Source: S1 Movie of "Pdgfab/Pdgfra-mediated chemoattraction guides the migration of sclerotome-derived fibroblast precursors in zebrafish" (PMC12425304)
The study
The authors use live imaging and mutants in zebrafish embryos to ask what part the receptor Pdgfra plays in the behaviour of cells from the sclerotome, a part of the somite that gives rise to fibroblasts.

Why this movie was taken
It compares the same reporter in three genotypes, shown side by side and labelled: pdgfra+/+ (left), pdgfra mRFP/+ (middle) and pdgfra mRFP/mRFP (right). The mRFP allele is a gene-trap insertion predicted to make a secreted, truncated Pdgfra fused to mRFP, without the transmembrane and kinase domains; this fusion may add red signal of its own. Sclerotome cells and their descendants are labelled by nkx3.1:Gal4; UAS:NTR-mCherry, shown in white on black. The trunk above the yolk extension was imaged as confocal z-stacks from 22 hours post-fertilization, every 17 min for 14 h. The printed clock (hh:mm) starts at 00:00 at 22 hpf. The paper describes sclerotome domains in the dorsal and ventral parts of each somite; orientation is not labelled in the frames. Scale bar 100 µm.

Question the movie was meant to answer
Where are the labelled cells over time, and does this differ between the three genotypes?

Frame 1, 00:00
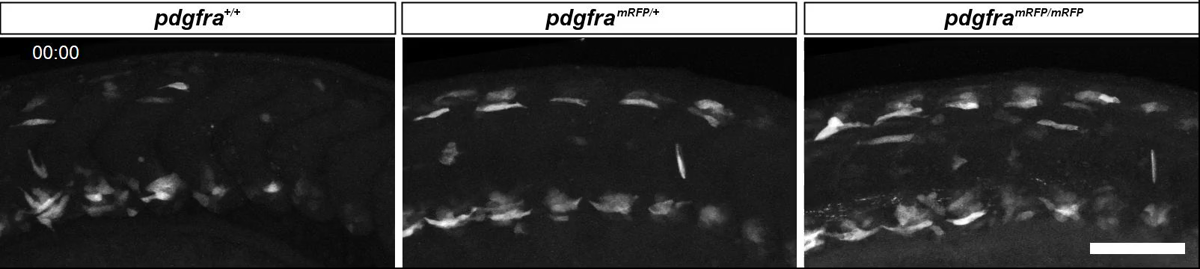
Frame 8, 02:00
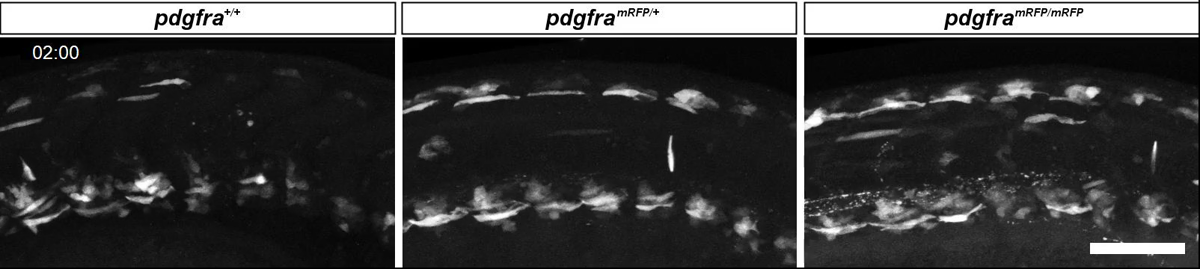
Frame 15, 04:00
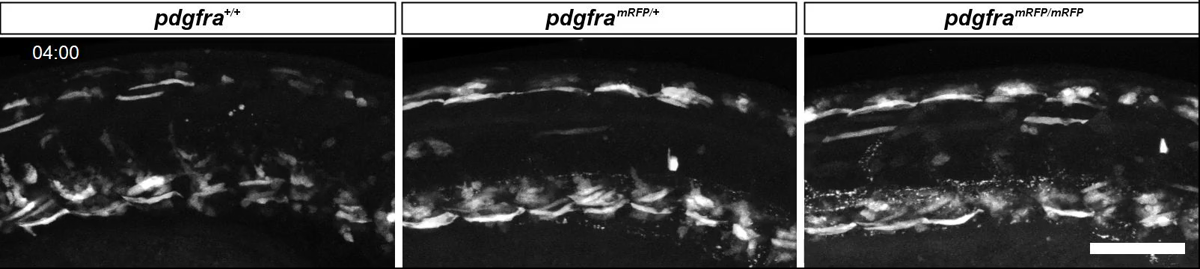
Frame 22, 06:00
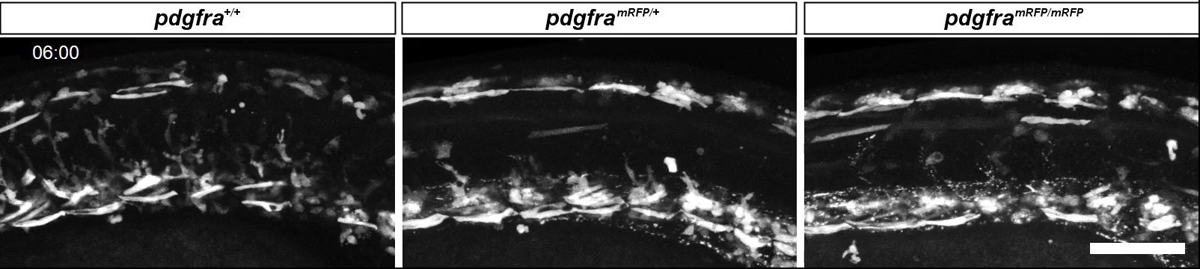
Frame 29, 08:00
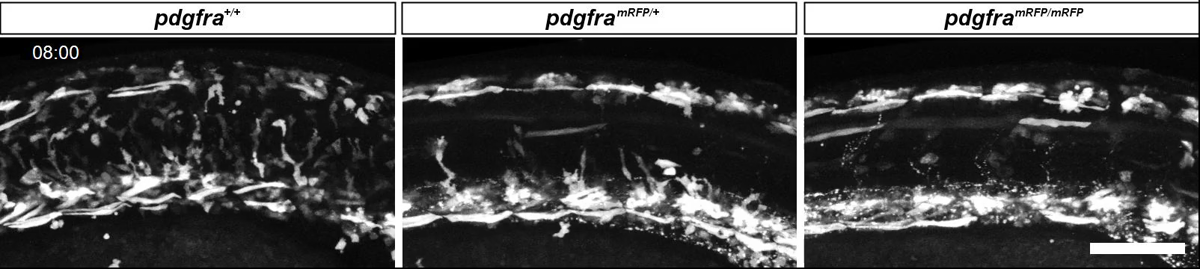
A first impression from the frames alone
The isolated upright cells may be notochord cells leaving the coin stack, not sclerotome migrants. Seen: in both mRFP carriers a thin, upright, unbranched spindle (roughly 35 µm tall in the heterozygote, judged from the scale bar) stands alone in the gap. It thickens at its ventral end, loses its dorsal tip at about 02:34-04:17 and becomes a compact body without travelling. The heterozygous body is then two blocks by 07:08, one lying along the body axis. The homozygous cell collapses at nearly the same time. Known: zebrafish notochord precursors are thin discs stacked like coins, which look like upright lines edge-on, and some become flattened sheath cells at the notochord edge. Inference: ventral collapse followed by spreading or division fits a disc moving into the sheath layer better than migration or death. If so, these cells should be left out of dispersal counts.

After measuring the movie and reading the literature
Stray upright cells are probably notochord, not migrants
Three brightly labelled upright cells in a movie of migrating connective-tissue precursors are probably coin-shaped cells of the notochord (the embryo's central rod), labelled by accident, although no notochord marker was available to prove it.

The zebrafish notochord begins as a stack of coin-like cells. In the 8 h after 18-19 hpf, front to back, coins start to become vacuolated core cells or flat sheath cells. From the side, one labelled coin would be a thin upright line. The deciding tests, position in depth and notochord or nuclear markers, cannot be run on these projections, so identity is unproven in all three cells found.

What is seen: 3 slivers in 3 embryos, one per genotype, and 3 of 3 collapse into a compact body. The two in mRFP carriers are smooth, unbranched, 34-38 µm tall and alone from the first frame. The authors' notochord outlines are about 40 µm wide by eye, at a similar height.

The heterozygous cell keeps its ventral end fixed and shortens from 38 to 18 µm between 03:08 and 04:00. The homozygous cell does the opposite, keeping its dorsal end. The first reader's "ventral collapse" in both is wrong, though collapse to either side suits a surrounding sheath. Both are rounded at 05:08 and later appear as two pieces. The homozygous cell then shifts about 27 µm caudally, so it does travel. The third, wild-type sliver is shorter (24 µm), oblique and near the ventral cluster; it becomes a smooth oval and was not seen to split.

The mRFP fusion is not needed to explain them: besides the wild-type cell, S1 Fig C shows two upright Kaede slivers in another heterozygote, without visible caspase-3.

Sclerotome migrants in the same panels rise from the ventral cluster and branch; a similar upright cell in S3 proved to be of that kind.

Against my reading: S3 has no convincing disc (0 of 1 comparable movie); the collapses show no front-to-back order, though embryos are not matched by level; and the vessel puncta did not give a clean notochord boundary.

I put notochord identity at about 82% for the two carrier cells and 65% for the wild-type one. Sheath fate (about 65%) and division (about 40%) are inferences.

Fig 2A and S1 Fig C show such cells, but the passages I read do not mention them. The counts I found concern tenocytes, fin cells and stained area, so the proposed exclusion from dispersal counts has nothing to correct here. The nearest paper, PMC9170247, already follows coins into sheath and vacuolated cells. What is left as new is the apparent stray labelling in this sclerotome line: a small caution for anyone identifying single cells near the notochord.

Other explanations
1. Sclerotome migrant or tenocyte precursor (about 11%; higher for the wild-type cell). For: the line's intended label; an S3 heterozygous upright cell of 32-33 µm. Against: carrier slivers stand isolated from frame 1, smooth and unbranched, while migrants in the same panels emerge from the ventral cluster and branch; the S3 cell rises from a cluster, extends processes and stays elongated.
2. Muscle or muscle progenitor (about 3%). Labelled fibres lie along the axis and lengthen; the slivers are perpendicular and collapse.
3. Dying cell (about 3%). For: rounding; small beads near the homozygous cell as it exits in frames 31-32. Against: outlines enlarge afterwards; the two Kaede slivers show no visible caspase-3, but they are other cells at one time point.
4. mRFP signal or artefact (about 1%). Against: wild-type and Kaede examples; smooth change from frame to frame.
5. Notochord but vacuolated fate (about 25-35% of the notochord case). For: C-shape with a dark gap in the homozygote. Against: no full-diameter vacuole in the heterozygote by frame 33; the homozygous cell leaves the field.

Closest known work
Nearest: PMC9170247 (opened, keyword passages). Same: coin-shaped zebrafish notochord precursors become sheath or vacuolated cells from 18-19 hpf onward, followed by time-lapse. Differs: dedicated notochord reporters. Left as new: only that a sclerotome line appears to label a few such cells by accident, so single discs can be followed.
PMC6235400 (opened, keyword passages): introduces nkx3.1:Gal4; UAS:NTR-mCherry and says it faithfully recapitulates nkx3.1; the only notochord-cell labelling in those passages is non-specific nkx3.2 probe staining.
PMC4256085 (opened, keyword passages): cell-cycle entry of newly formed notochord cells; this collapse is not in the passages read.
PMC12425304 (opened): source; cells visible, not described in what I read.

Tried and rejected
Upright-spindle detector: recovered both carrier slivers but missed the oblique wild-type cell, so its negatives hold only for upright examples. Extra hits: 1 weak in S1 wild type; in S3, 1 wild-type (not viewed up close), 4 heterozygous (two objects, both branching sclerotome-like on viewing), 0 homozygous. S2 at 50 hpf: no obvious labelled disc or vacuolated cell in sampled planes; too late to be a test. Drift as cause of collapse: rejected. Vessel puncta as a notochord boundary: not decisive, because the slivers were not masked out; the earlier draft overstated it. First tracker used a peak-relative threshold and a wrong scale; replaced by a check. Searches gave no report of notochord labelling in this line.

